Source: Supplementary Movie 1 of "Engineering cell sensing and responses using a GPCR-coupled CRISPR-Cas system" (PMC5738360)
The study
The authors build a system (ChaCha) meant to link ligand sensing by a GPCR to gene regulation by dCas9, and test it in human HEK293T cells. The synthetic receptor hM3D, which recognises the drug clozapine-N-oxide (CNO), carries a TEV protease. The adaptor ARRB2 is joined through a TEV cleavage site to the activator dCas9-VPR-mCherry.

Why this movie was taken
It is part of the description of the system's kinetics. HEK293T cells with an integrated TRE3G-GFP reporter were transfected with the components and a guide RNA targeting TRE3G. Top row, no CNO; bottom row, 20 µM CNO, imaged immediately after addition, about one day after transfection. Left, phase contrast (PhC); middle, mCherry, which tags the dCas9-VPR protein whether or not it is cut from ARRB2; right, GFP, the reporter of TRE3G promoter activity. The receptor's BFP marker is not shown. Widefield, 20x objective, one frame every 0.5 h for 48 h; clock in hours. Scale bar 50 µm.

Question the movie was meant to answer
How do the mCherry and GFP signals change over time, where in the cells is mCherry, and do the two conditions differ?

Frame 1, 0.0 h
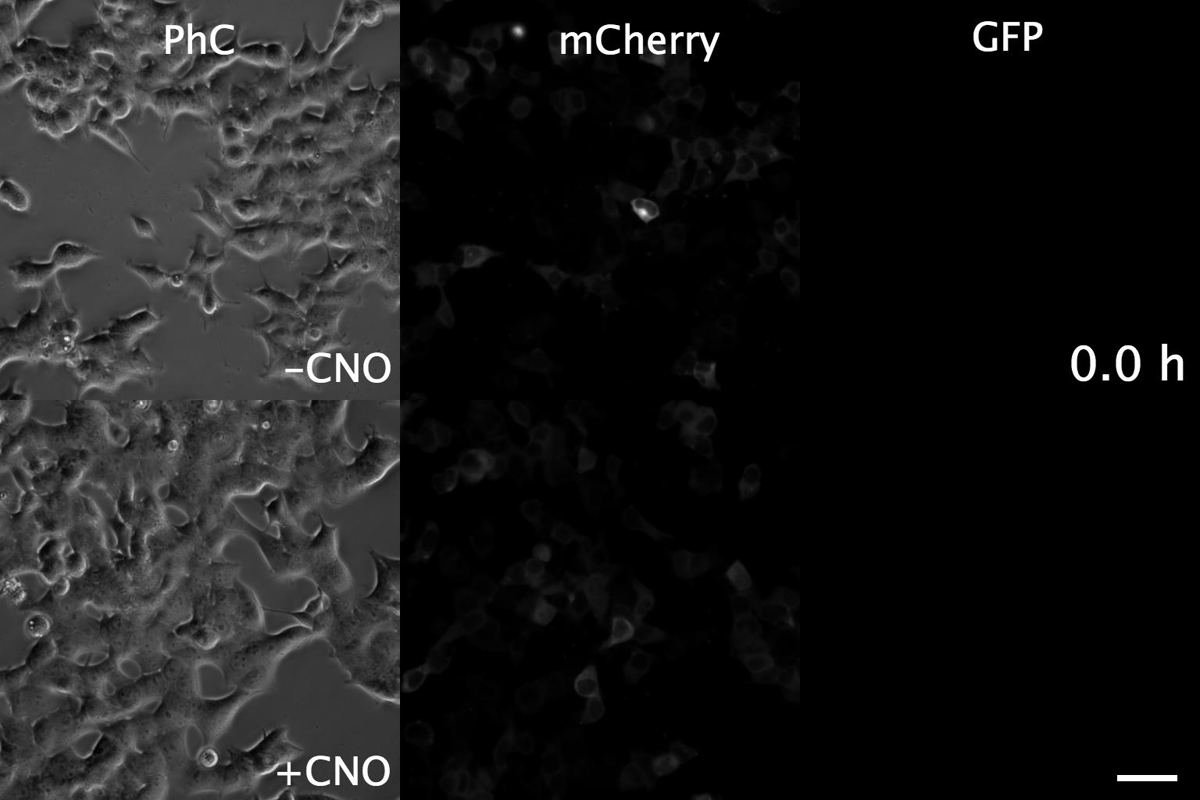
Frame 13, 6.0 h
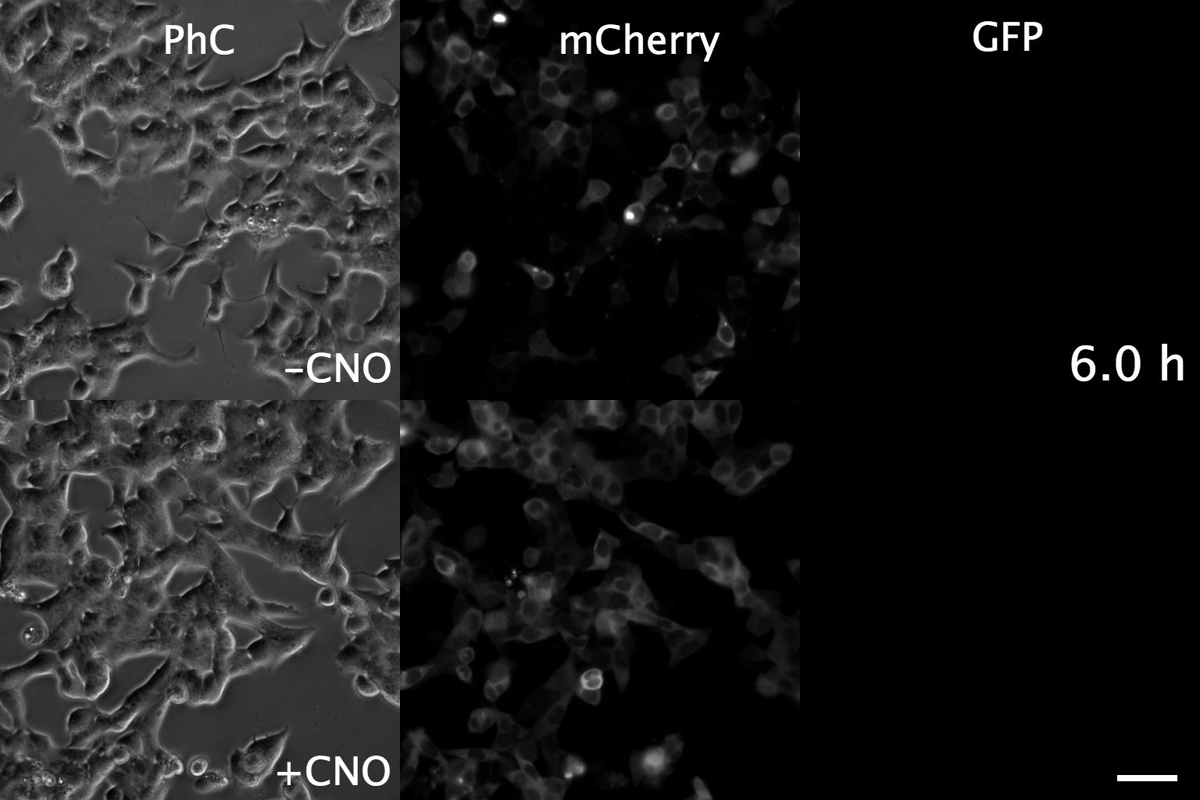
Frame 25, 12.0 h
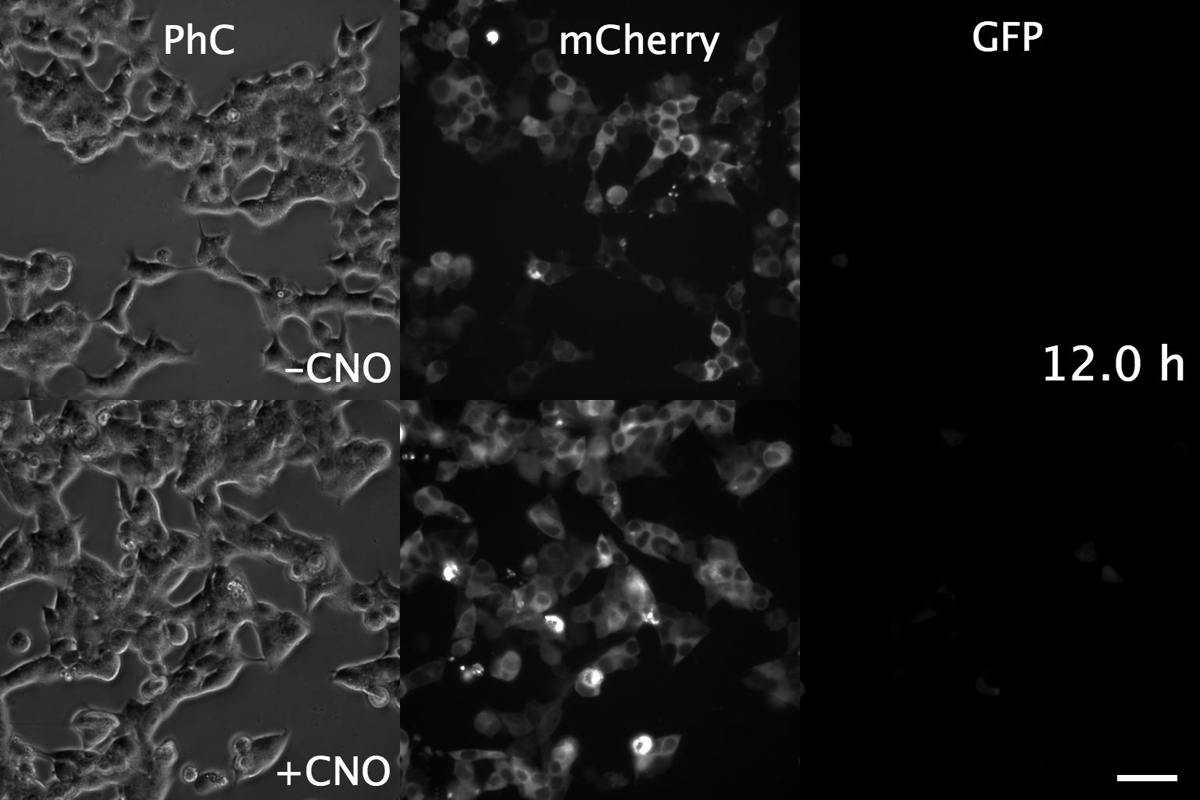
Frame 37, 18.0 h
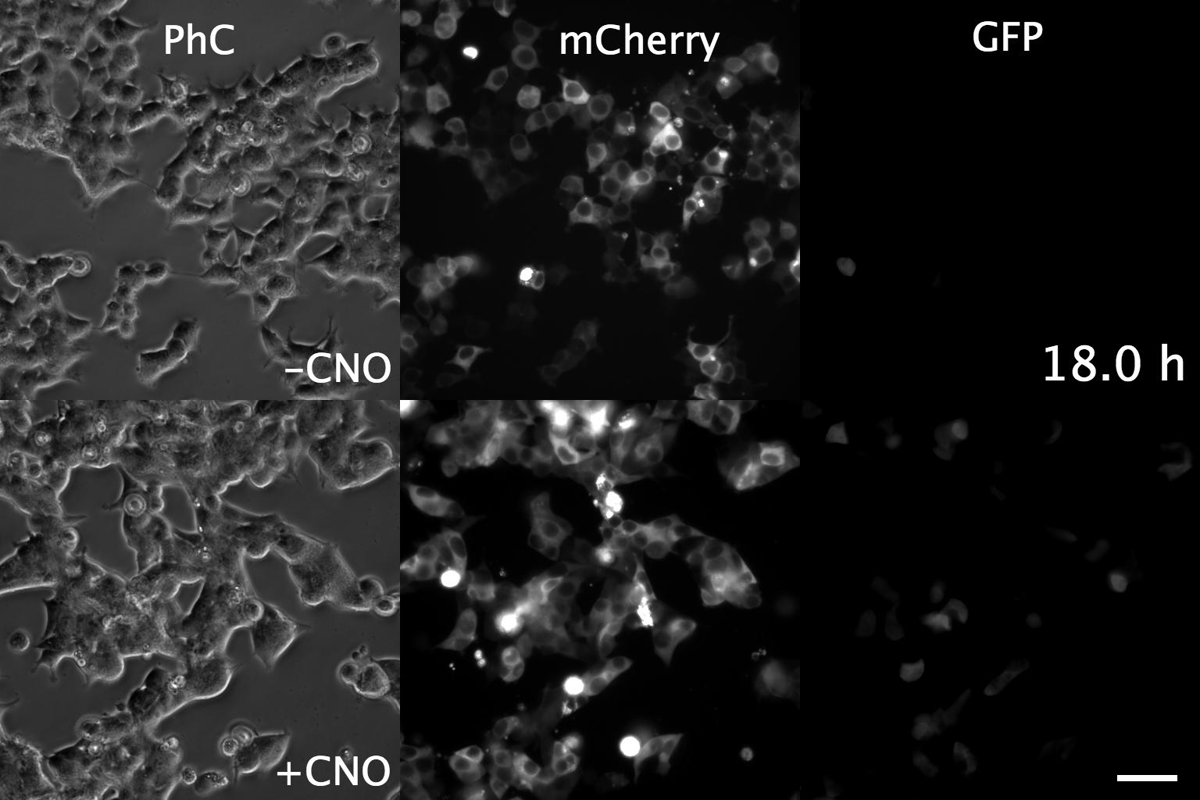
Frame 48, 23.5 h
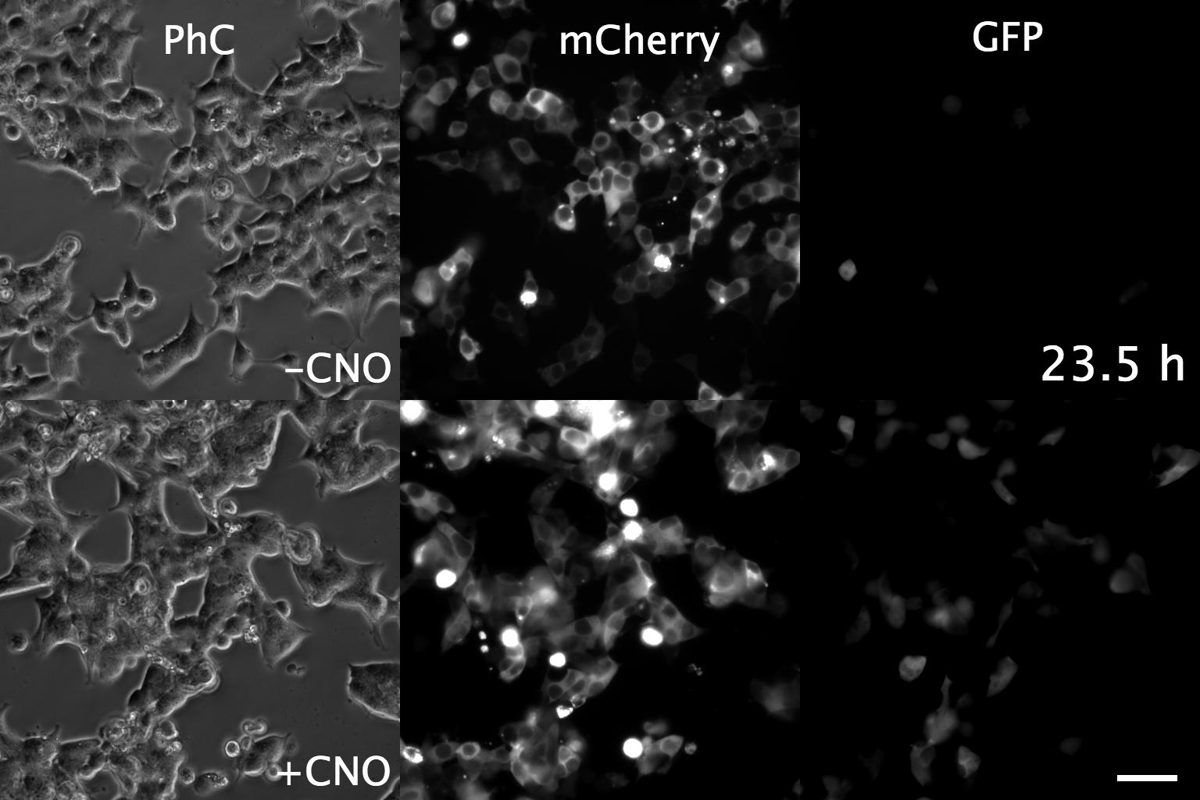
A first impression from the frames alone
CNO-treated cells accumulate more of the adaptor-activator from an equal start, within the first hours. Frames: mCherry is similarly weak in both fields at 0 h, but by 4-6 h the treated cells are clearly brighter and more extensively positive (notes: about 30% against 17% of field area at 6 h), before any GFP is visible. The design does not predict this, because mCherry marks cut and uncut protein alike. Established: hM3D is Gq-coupled, and Gq/PKC signalling can boost some viral promoters commonly used in expression plasmids; the promoter here is not given. Inference: CNO may raise expression of all plasmid components, or cutting or receptor binding may stabilise the protein. If receptor and guide RNA also rise, part of the GFP gap would be an indirect dose effect that matching on mCherry alone cannot remove. The summary reports the same direction in five further fields per condition, but well-to-well differences remain possible.

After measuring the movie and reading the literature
Drug-treated cells also gain more activator protein
In all five treated fields, and in none of five untreated fields to the same degree, the gene activator protein began to build up faster about an hour after the drug was added, hours before the reporter gene turned on, although the drug was only meant to release that protein; the cause was not tested.

The cause cannot be tested here: no movie has CNO without the receptor, a Gq block, a sham addition or clearly replicated wells. What can be tested is whether the protein accumulates faster after CNO, and it does.

mCherry marks the activator whether cut or not, so release alone should not change its total. The main fields start at 3.17 and 3.24 grey levels and reach 7.43 and 13.36 at 6 h. In Movie 2 all five treated fields rise more (2.78-4.80-fold) than all five untreated fields (1.79-2.07-fold). One field per row is the main field again, so four per condition are new, and they still separate four from four.

Timing is the most informative part. In the first half hour the rates do not differ clearly. From 2.5 to 4 h the rate is 1.44-2.01 times its early value in 5 of 5 treated fields; 4 of 5 untreated fields slow and one rises slightly, to 1.13. Four of five treated fields later ease; one keeps climbing. GFP is absent at sampled times to 6 h, and saturation, background or bleed-through do not explain the difference.

Evidence at cell level is mixed. Dim points followed forward brighten more with CNO in every field, but bright points followed backward overlap between conditions, and direct tracks show no clear difference at 3 h. The field total is firmer than the per-cell claim.

The paper shows that this protein is driven by CMV. That enhancer responds to PKC, MAPK and CREB signals, and hM3D couples to Gq (established knowledge). A synthesis pulse fits best in 4 of 5 treated fields, but also in 2 of 5 untreated ones, and the fifth treated field prefers a smooth ramp without any event. I infer receptor-driven expression as the leading cause, at a little under even odds. A well difference is the main rival.

The strongest contrary result is the authors' flow cytometry: adaptor level at one day hardly changes with CNO for the SFFV receptor and looks no higher for PGK. It counted only triple-positive cells, which selects different cells in the two conditions, so it limits the claim without settling it. Fig. 2a and Supp. Fig. 4 show brighter treated mCherry at 24 and 48 h without comment. The no-TEVp control reports only GFP, which stays low with CNO, so any dose effect adds to cleavage and does not replace it.

Responsive CMV promoters are a known confounder; the possible new part is a case in a GPCR-dCas9 device. The decisive test is mCherry in receptor-free and no-TEVp cells, with Gq blocked and wells randomised.

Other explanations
Shares, adding to 100% with the 45% above.
1. Well difference in transfection, density or timing of expression: 25%. For: apparently one well per condition; one +CNO field fits a smooth ramp; flow shows little change; phase texture covers slightly more area with CNO (0.60 against 0.58 at 0 h, 0.70 against 0.66 at 6 h). Against: 5 of 5 treated fields accelerate after addition and 4 of 5 then ease; a static difference should show from the first frame.
2. Handling at CNO addition in that well (liquid, temperature, vehicle): 10%. Same timing; no sham described in the passages read. The CMV promoter can respond to cooling (abstract of PMC8469586).
3. Slower loss of the cut or receptor-bound protein: 12%. Against: pure stabilisation fits worse than a synthesis pulse in 4 of 5 +CNO fields, and adding rising synthesis does not rescue it in those four; in the fifth it ties with the ramp on error but not on AICc. Not excluded by chase.
4. CNO (20 uM) acting without hM3D: 5%. Supp. Fig. 2c shows CNO-independent GFP up to 10 uM, but in a TRE3G-driven line, with mCherry used as an axis.
5. Feedback of dCas9-VPR on its own plasmid, or focus, clipping, saturation, GFP bleed-through: 3%. GFP is absent and saturation almost nil at these times, backgrounds equal.

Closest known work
Nearest opened: PMC4055774 (by keyword). Same: CMV major immediate early promoter driven by ERK-MSK-CREB signalling, with a citation to Liu et al. 2010 (phorbol ester, PKC-delta, CREB, NF-kB; PMC2919020, tried, not open). Differs: latent virus, not a plasmid in HEK293T, and no arrestin-protease device. Left as new: timed ligand-linked gain of the effector itself in a GPCR-dCas9 device, without shown mechanism.
Also opened by keyword: PMC9855867 (split-TEV arrestin assay on CMV-pcDNA3, says promoter choice may alter performance, no ligand effect on components reported in passages read); PMC10322906 (Tango-Trio, serum may artificially enhance the reporter promoter; concerns reporter); PMC3510093 (US28 activates PLC, not required for immediate early expression in endothelial cells). Abstract opening only: PMC8469586 (CMV enhancer responds to hypothermia in HEK293).

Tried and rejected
Cell tracking left too few tracks and no clear difference at 3 h. Backward optical flow overlaps between conditions in two of three brightness bins. Thresholded area after 8 h was dropped because of the shared background jump. The fit to mean curves (RMSE 0.033 pulse, 0.072 step, 0.123 stabilisation) was repeated field by field with a no-event ramp and stabilisation plus ramp; pulse best in 4 of 5 +CNO fields, ramp best in the fifth, pulse also best in 2 of 5 -CNO fields. The earlier statement that all treated fields peak near 3.25 h is withdrawn: 3 of 5 peak there, one at 2.25 h, one at 7.25 h. The reader's 'five further fields' is corrected to four. Ten searches of the open collection found no ligand-raised adaptor in Tango or ChaCha systems.

